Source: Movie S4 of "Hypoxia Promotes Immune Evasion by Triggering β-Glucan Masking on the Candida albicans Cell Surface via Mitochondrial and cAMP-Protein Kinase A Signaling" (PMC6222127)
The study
The authors grow the fungal pathogen C. albicans with normal or low oxygen and ask whether oxygen level affects its cell wall, the exposure of β-glucan at its surface, and its interactions with innate immune cells.

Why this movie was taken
It is one of 12 movies (4 from each of 3 mice) of the hypoxic condition in a phagocytosis assay; matching movies show yeast grown in normoxia. Wild-type C. albicans (SC5314) was grown for 5 h under nitrogen, fixed with thimerosal, and mixed at time 0 with live mouse bone marrow-derived macrophages, 3 yeast cells per macrophage. The view is a single greyscale panel with no fluorescent marker mentioned for this assay. It was filmed on a spinning disk microscope at 1-min intervals; the printed clock (h:min:s) runs from 0 to about 1 h 56 min. No scale bar is visible in the frames supplied. The main text cites the movies by different numbers, but file number and caption both indicate the hypoxic condition.

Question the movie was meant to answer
How do macrophages interact with hypoxia-grown yeast cells over about two hours, and are any yeast cells taken up?

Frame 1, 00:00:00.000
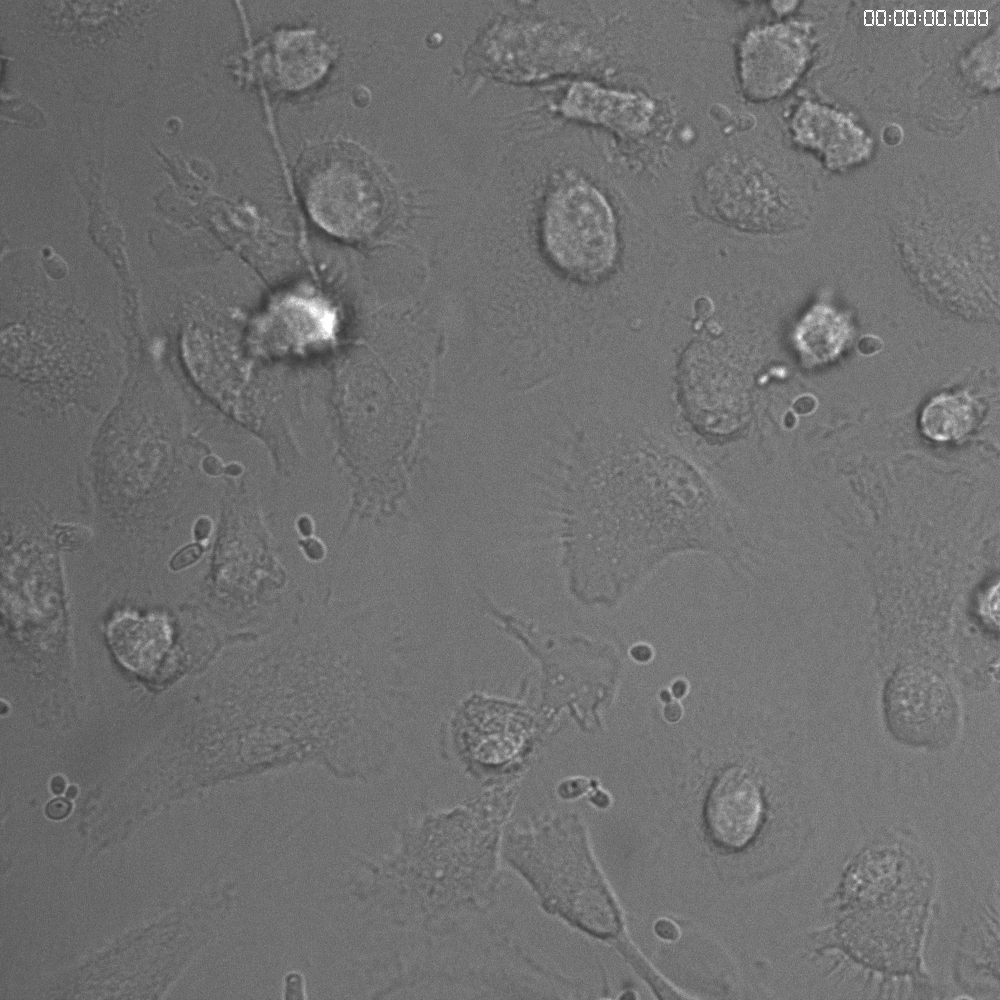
Bone marrow-derived macrophages share the dish with budding *C. albicans* yeast, and the test is whether they find, bind and engulf them. In other work, macrophages recognise *Candida* through surface receptors, with Dectin-1 binding β-glucan and lectins such as the mannose receptor binding the outer mannans. Binding drives actin to push membrane around the particle and close it into a phagosome. Mannan can hide much of the β-glucan, so a wall remodelled in low oxygen could change how readily this begins. Because thimerosal has killed the yeast, they should neither bud further nor form hyphae. Any active capture must come from the macrophages, while the walls keep the state set during hypoxic growth.

At time 0 the macrophages are adherent and varied: some are thinly spread with granular cytoplasm, some are elongated, and others are compact and thicker, with fine filopodia or retraction fibres at many edges. The yeast are small, sharply outlined ovals, many still joined to buds, so one target is often a two- or three-cell cluster. Most lie in the gaps between macrophages. A few sit against a macrophage margin, including one beside a compact cell, but proximity alone does not show binding. No yeast is clearly internalised yet.

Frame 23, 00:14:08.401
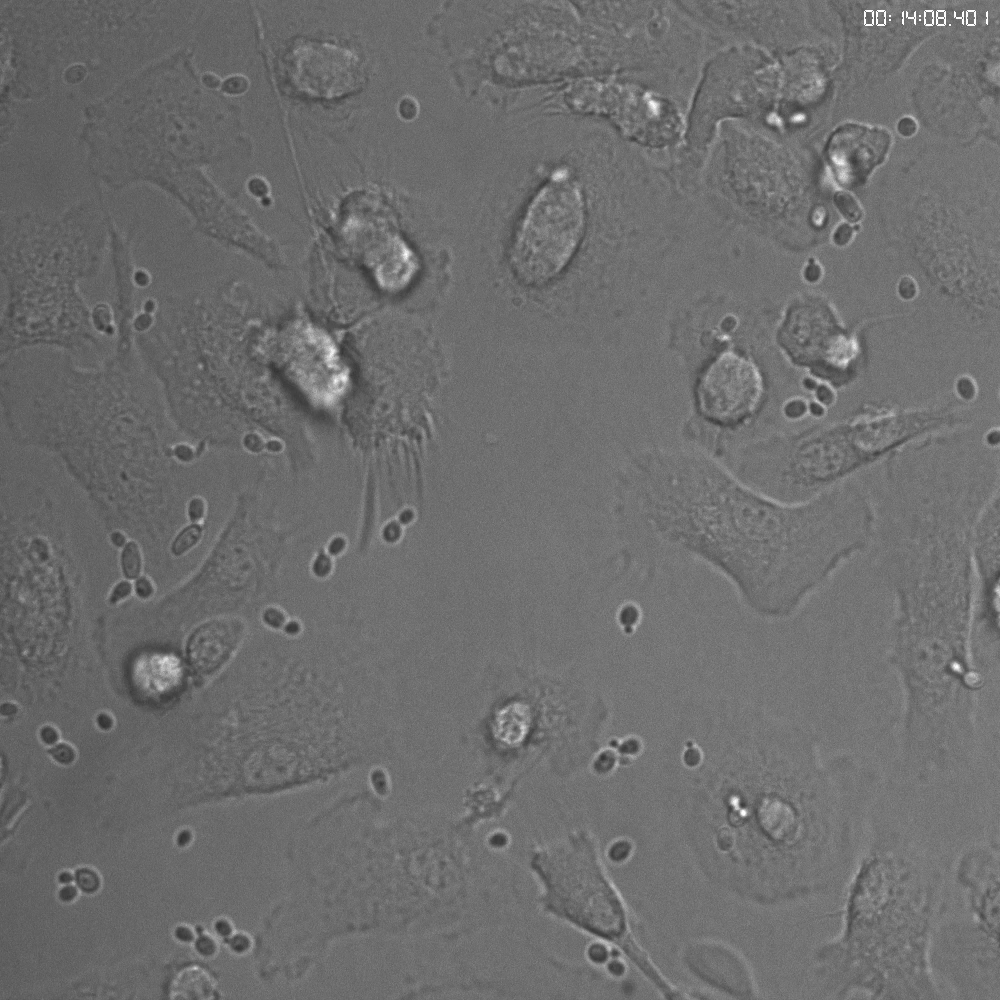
The macrophages make their first lasting captures as more yeast settle onto them. The killed fungi cannot be multiplying: new single cells and clusters come into focus from above, and about twice as many lie on the dish as in the first minutes. In the broad macrophage at the lower right, a budding cluster reaches the thin lamella at about 9 min and lies beside the thick cell body by about 13 min, turning bright as it goes. A second budding pair lands on the same lamella at about 11 min. The first cluster's inward path is probably actin flow carrying bound yeast, or early engulfment. Many other clusters still shift and rotate freely.

The macrophages are also remodelling. A compact cell near the right side flattens into a spindle, while the broad macrophage beside it advances a smooth lamella and loses its fringed rear. Another draws back, leaving long retraction fibres anchored to the dish. Actin polymerisation at leading edges and actomyosin contraction behind probably drive this, carrying membrane to new targets whether or not the cells sense the yeast.

At the upper right, a bright yeast pair stays against one compact macrophage from about 3 min, so it is probably bound. In the granular macrophage at the left margin, a small oval body persists within the cell outline for several minutes, a candidate for uptake. It could still lie on top, because this view cannot show phagosome closure.

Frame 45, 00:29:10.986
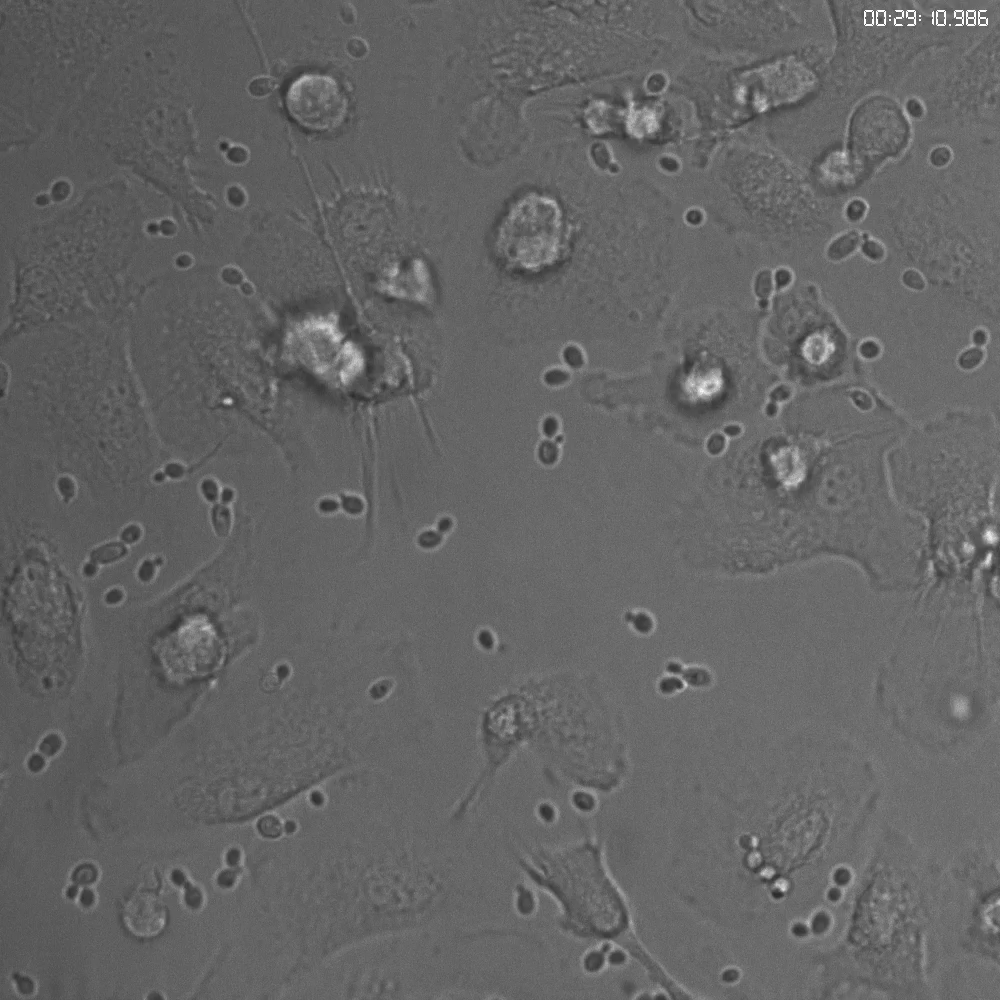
One macrophage now holds several yeast beside its nucleus, although most yeast remain outside after nearly half an hour. In the broad cell at the lower right, the mother of the second budding pair turns pale over the lamella at about 14 to 18 min and then moves in beside the first cluster. By 29 min the two groups form a chain next to the nucleus. These bodies arrived as yeast, so they are not simply vacuoles. Their shared inward path fits engulfment followed by transport, as in other macrophages, where dynein carries large phagosomes to the nucleus (PMC5719076). Being drawn in on top of the cell remains possible.

Other macrophages bind yeast as they move. Near the right margin, one quickly pulls in its rear at about 27 min and lifts yeast pairs with it, so they are probably held firmly. A budding pair also settles on the lamella of the lower-left spread cell, where its mother turns pale. On the left, another pair stays at the tip of a thin macrophage process, a possible tether.

The central macrophage below the open gap has flattened into a fan-shaped lamella with one narrow tail, probably driven by actin growth in front and myosin contraction behind. A compact cell at the lower left creeps onto its spread neighbour. The oval in the left-margin macrophage has faded to an outline at the same end of the cell, so uptake there is neither lost nor proven.

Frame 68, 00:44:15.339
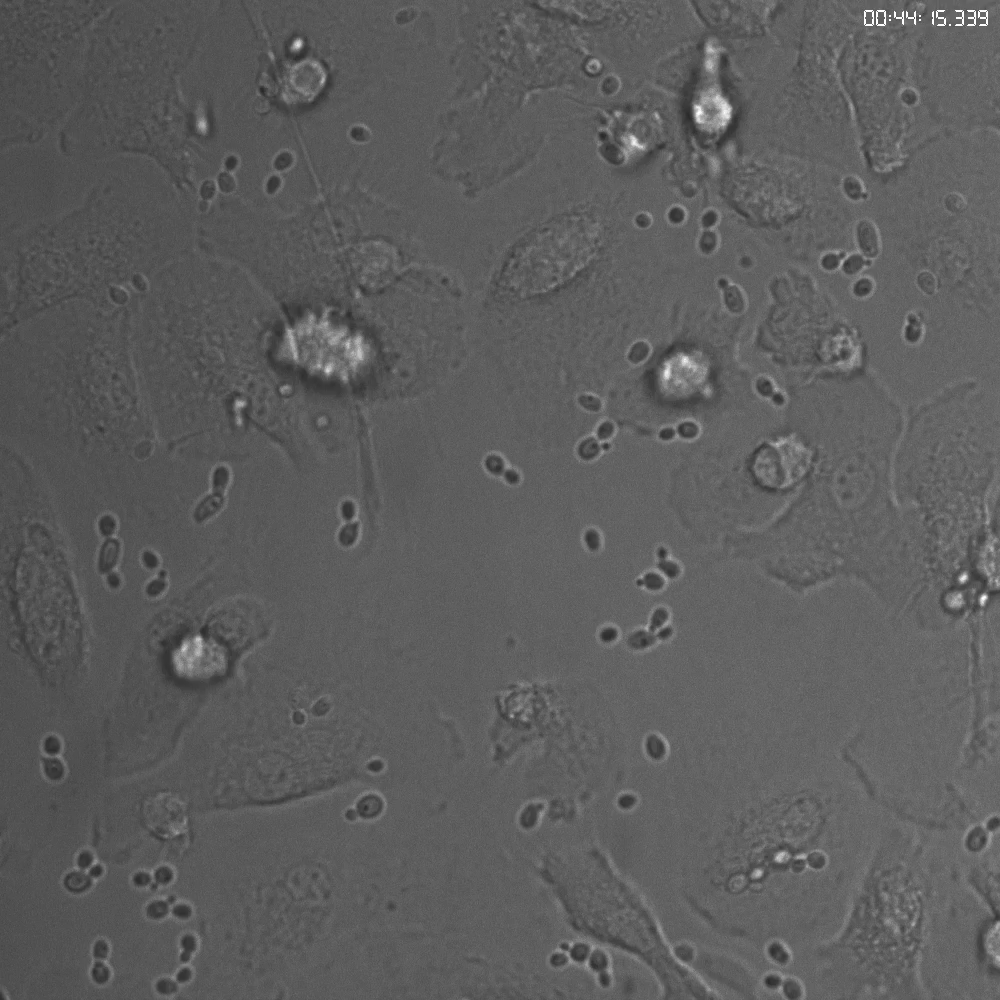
The macrophages keep switching between rounded and spread states, and several yeast stay attached through these changes. The compact cell above the open gap flattens within a few minutes, its thick body thinning into a spindle-shaped centre inside a broad lamella, probably as actin growth and new adhesions outpace cortical tension. Its neighbour on the right does the reverse, drawing in a long process and rounding up, as expected from actomyosin contraction and loss of adhesion. A yeast appeared as a pale outline over the new lamella, but probably the same cell is later distinct at its edge, so overlap need not mean ingestion.

The chain beside the nucleus of the lower-right macrophage rearranges but stays with that cell while free clusters drift, and another budding pair comes to lie against the group. In the lower-left spread macrophage, a single yeast crosses onto the lamella and comes to rest beside the budding pair already there. Such inward movement fits binding to membrane that flows toward the cell body.

On the left, the budding pair at the process tip moves onto the edge of the adjacent granular macrophage and becomes a pale outline, so contact is closer even though the process no longer holds it. Several yeast gather against the round macrophage at the upper left, and the bright pair stays with its compact host at the upper right. The number of settled yeast is close to its plateau, so later contacts depend more on movement along the dish.

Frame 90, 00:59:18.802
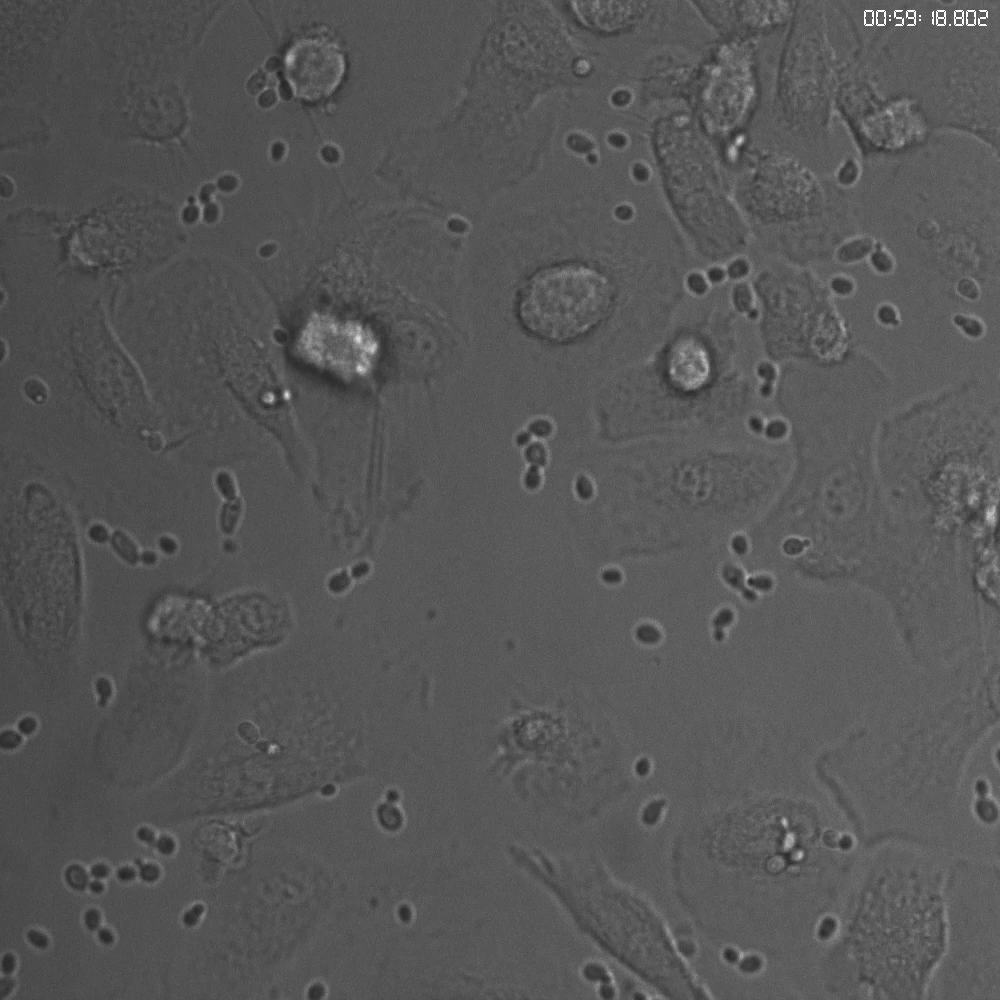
The lower-right macrophage appears to begin taking in another yeast while most yeast stay outside. Its bright chain gathers into a tighter group beside the nucleus, as expected if phagosomes were being carried inward. The budding pair lying against it stays dark until about 53 min; by 56 min the mother has become a pale outline while its bud is still dark. This fits membrane enclosing the mother first, with the bud still exposed, although a tilt of the pair could look similar.

In the lower-left spread macrophage, the budding pair and the single yeast lose their dark outlines within about five minutes, and one becomes bright as they shift toward the nucleus. Binding or uptake is likelier than drift, because all move with the cell. A small yeast at this cell's lower margin stays attached without entering. A tiny-budded yeast also reaches the edge of the broad macrophage at the right at about 57 min.

The macrophages keep cycling between contraction and spreading. Above the open gap, the cell that had just flattened draws its thick body into a ball within about three minutes, then widens again into an oval. Such a quick reversal with no yeast attached probably reflects shifts between cortical myosin tension and adhesion. To its lower right, a compact macrophage spreads into a thin sheet with its nucleus visible. The yeast cluster on the round macrophage at the upper left stays in contact, which is more than a passing touch but shows no closure.

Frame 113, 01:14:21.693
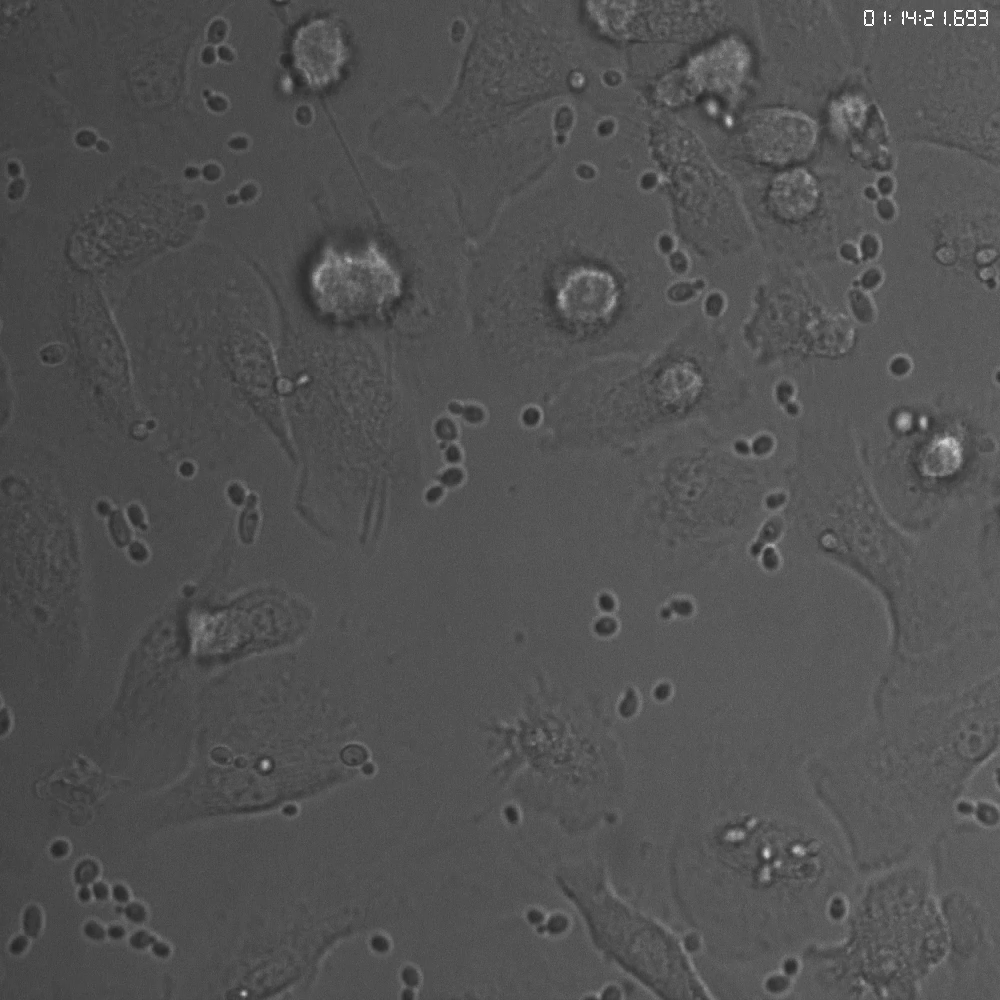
The lower-right macrophage probably completes another uptake. The budding pair at the edge of its nuclear region moves in among the bright bodies: the mother turns bright at about 1 h 03 while the bud is still dull, and the bud brightens several minutes later. The bodies then disperse and rearrange but all stay around the nucleus. Entry of mother before bud, followed by independent movement inside the cell, fits engulfment and then phagosomes moving along microtubules, better than a cluster drifting on top. At least one yeast in this group stays dark, so it may be at another height or incompletely enclosed.

In the lower-left macrophage, the earlier bodies stay within the cell outline while changing between pale, bright and dark, so contrast alone does not prove ingestion. At about 1 h 10 a budding yeast touches the tip of this cell and comes to lie over its edge. The yeast at the edge of the broad right-hand macrophage appears inside the outline at about 1 h 05 to 1 h 09, then lies at the margin again as the cell reshapes, which makes it bound rather than clearly ingested.

Elsewhere the cell above the open gap gradually contracts again, leaving a thin surrounding lamella, while its lower-right neighbour flattens. Late in the interval, the granular macrophage at the right margin becomes compact within a few minutes, with bright yeast beside it. The round macrophage at the upper left still carries yeast against its edge. Most yeast remain free.

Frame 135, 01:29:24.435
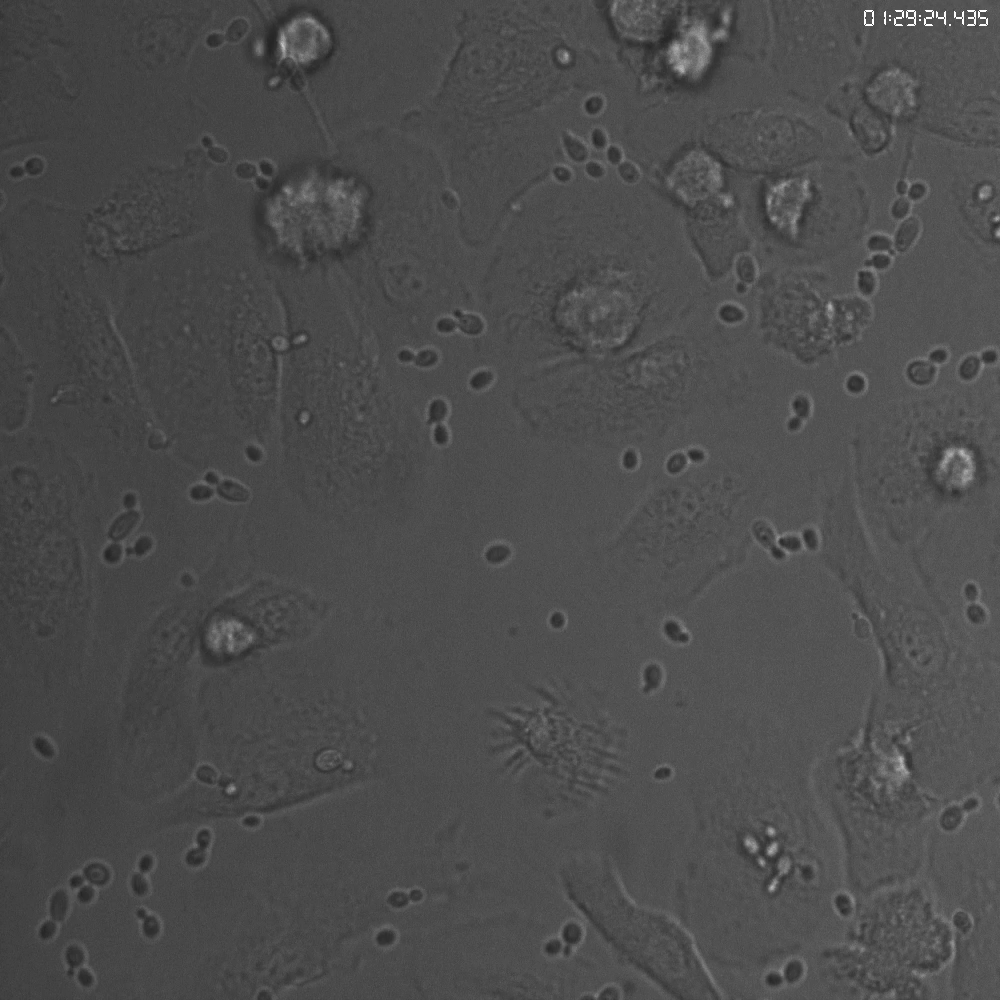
Two more macrophages draw yeast inward, again without a resolved cup. In the lower-left macrophage, the budding yeast at the tip moves inside the outline: by about 1 h 23 the mother is a pale ring, and by about 1 h 28 its bud, dark until then, is bright. This fits a mother enclosed before its bud, though drift above the cell remains possible. Another small yeast stays dark at the lower margin, showing that attachment need not lead to entry.

In the elongated macrophage at the upper right, a bright yeast-sized body beside a free dark yeast becomes a pale outline inside the margin at about 1 h 16 and crosses to the opposite side of the cell within about five minutes, as expected of bound or ingested yeast carried by the cell. The yeast at the broad right-hand macrophage stays attached to its margin but mostly outside it.

In the lower-right macrophage the bodies scatter and then regroup beside the nucleus, as expected of phagosomes moving on microtubules. They look smaller than free mother cells, probably because buds are among them and bright contrast narrows their outlines.

The macrophage above the gap slowly spreads again, its tall body widening and losing contrast, and its lower-right neighbour flattens too. The thick, ruffled macrophage to its upper left moves toward the round cell at the top, which still carries yeast. Below the gap, another develops radial folds, probably as its lamella contracts against adhesions. Most yeast remain free.

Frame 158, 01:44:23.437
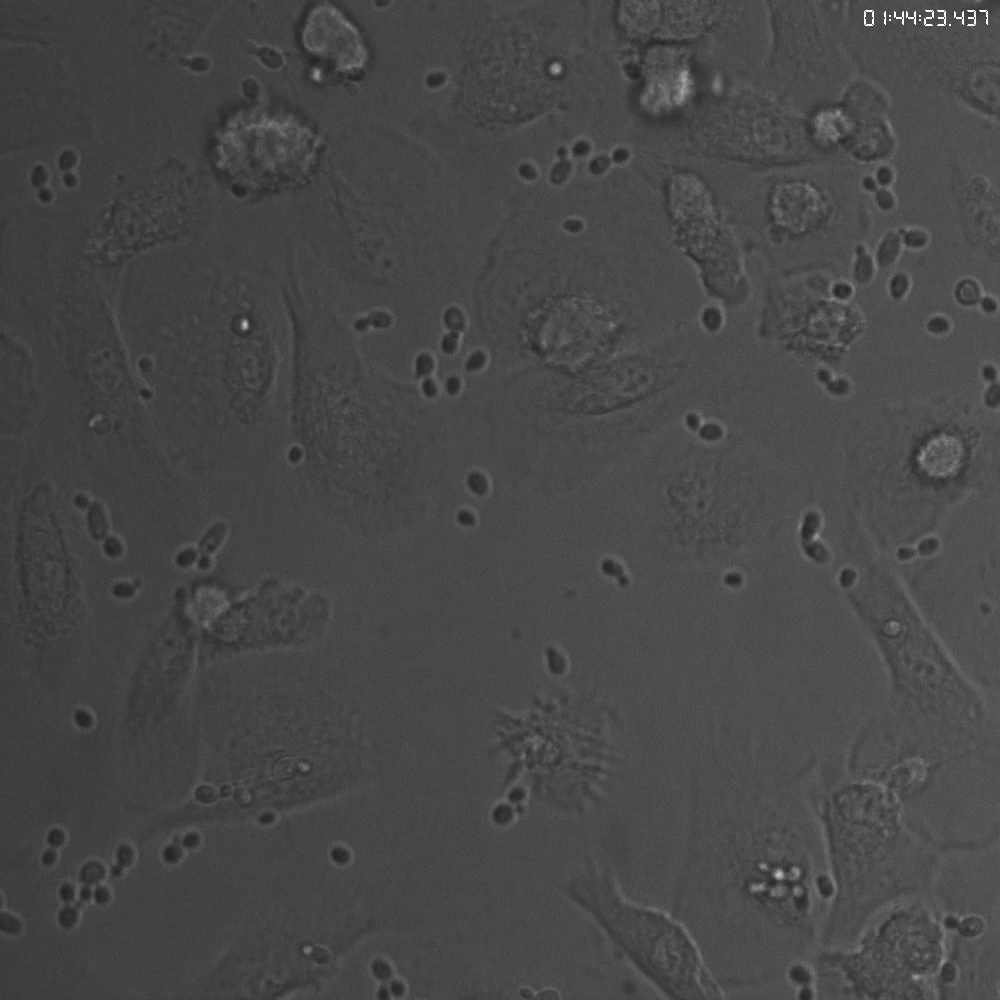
A macrophage at the right now draws a yeast across its margin. In this spindle-shaped cell, the tiny-budded yeast that had stayed at the edge turns pale at about 1 h 31, straddles the margin at about 1 h 33, lies inside the outline by about 1 h 36 and is near the nucleus by 1 h 44. This gradual passage after long attachment fits slow engulfment, although the cell narrows at the same time and could also slide beneath it.

At the upper right, the bright body carried by the elongating macrophage reaches the edge facing its compact neighbour. It is gone from there by about 1 h 35, when a pale ring appears on that neighbour's lamella and then moves beside its cell body. The yeast was probably handed over or released between the two cells. A larger budding yeast nearby stays dark and separate, so it is not the source.

In the lower-left macrophage, the budded yeast and the older oval chain both remain with the cell as free clusters rearrange, favouring binding or ingestion over drift. The lower-right macrophage keeps its group beside the nucleus.

The elongating macrophage's compact body flattens, probably through new adhesion and lower cortical tension, with one yeast staying near its tip. The ruffled upper-left macrophage continues migrating and has yeast against it. Free yeast are still the majority.

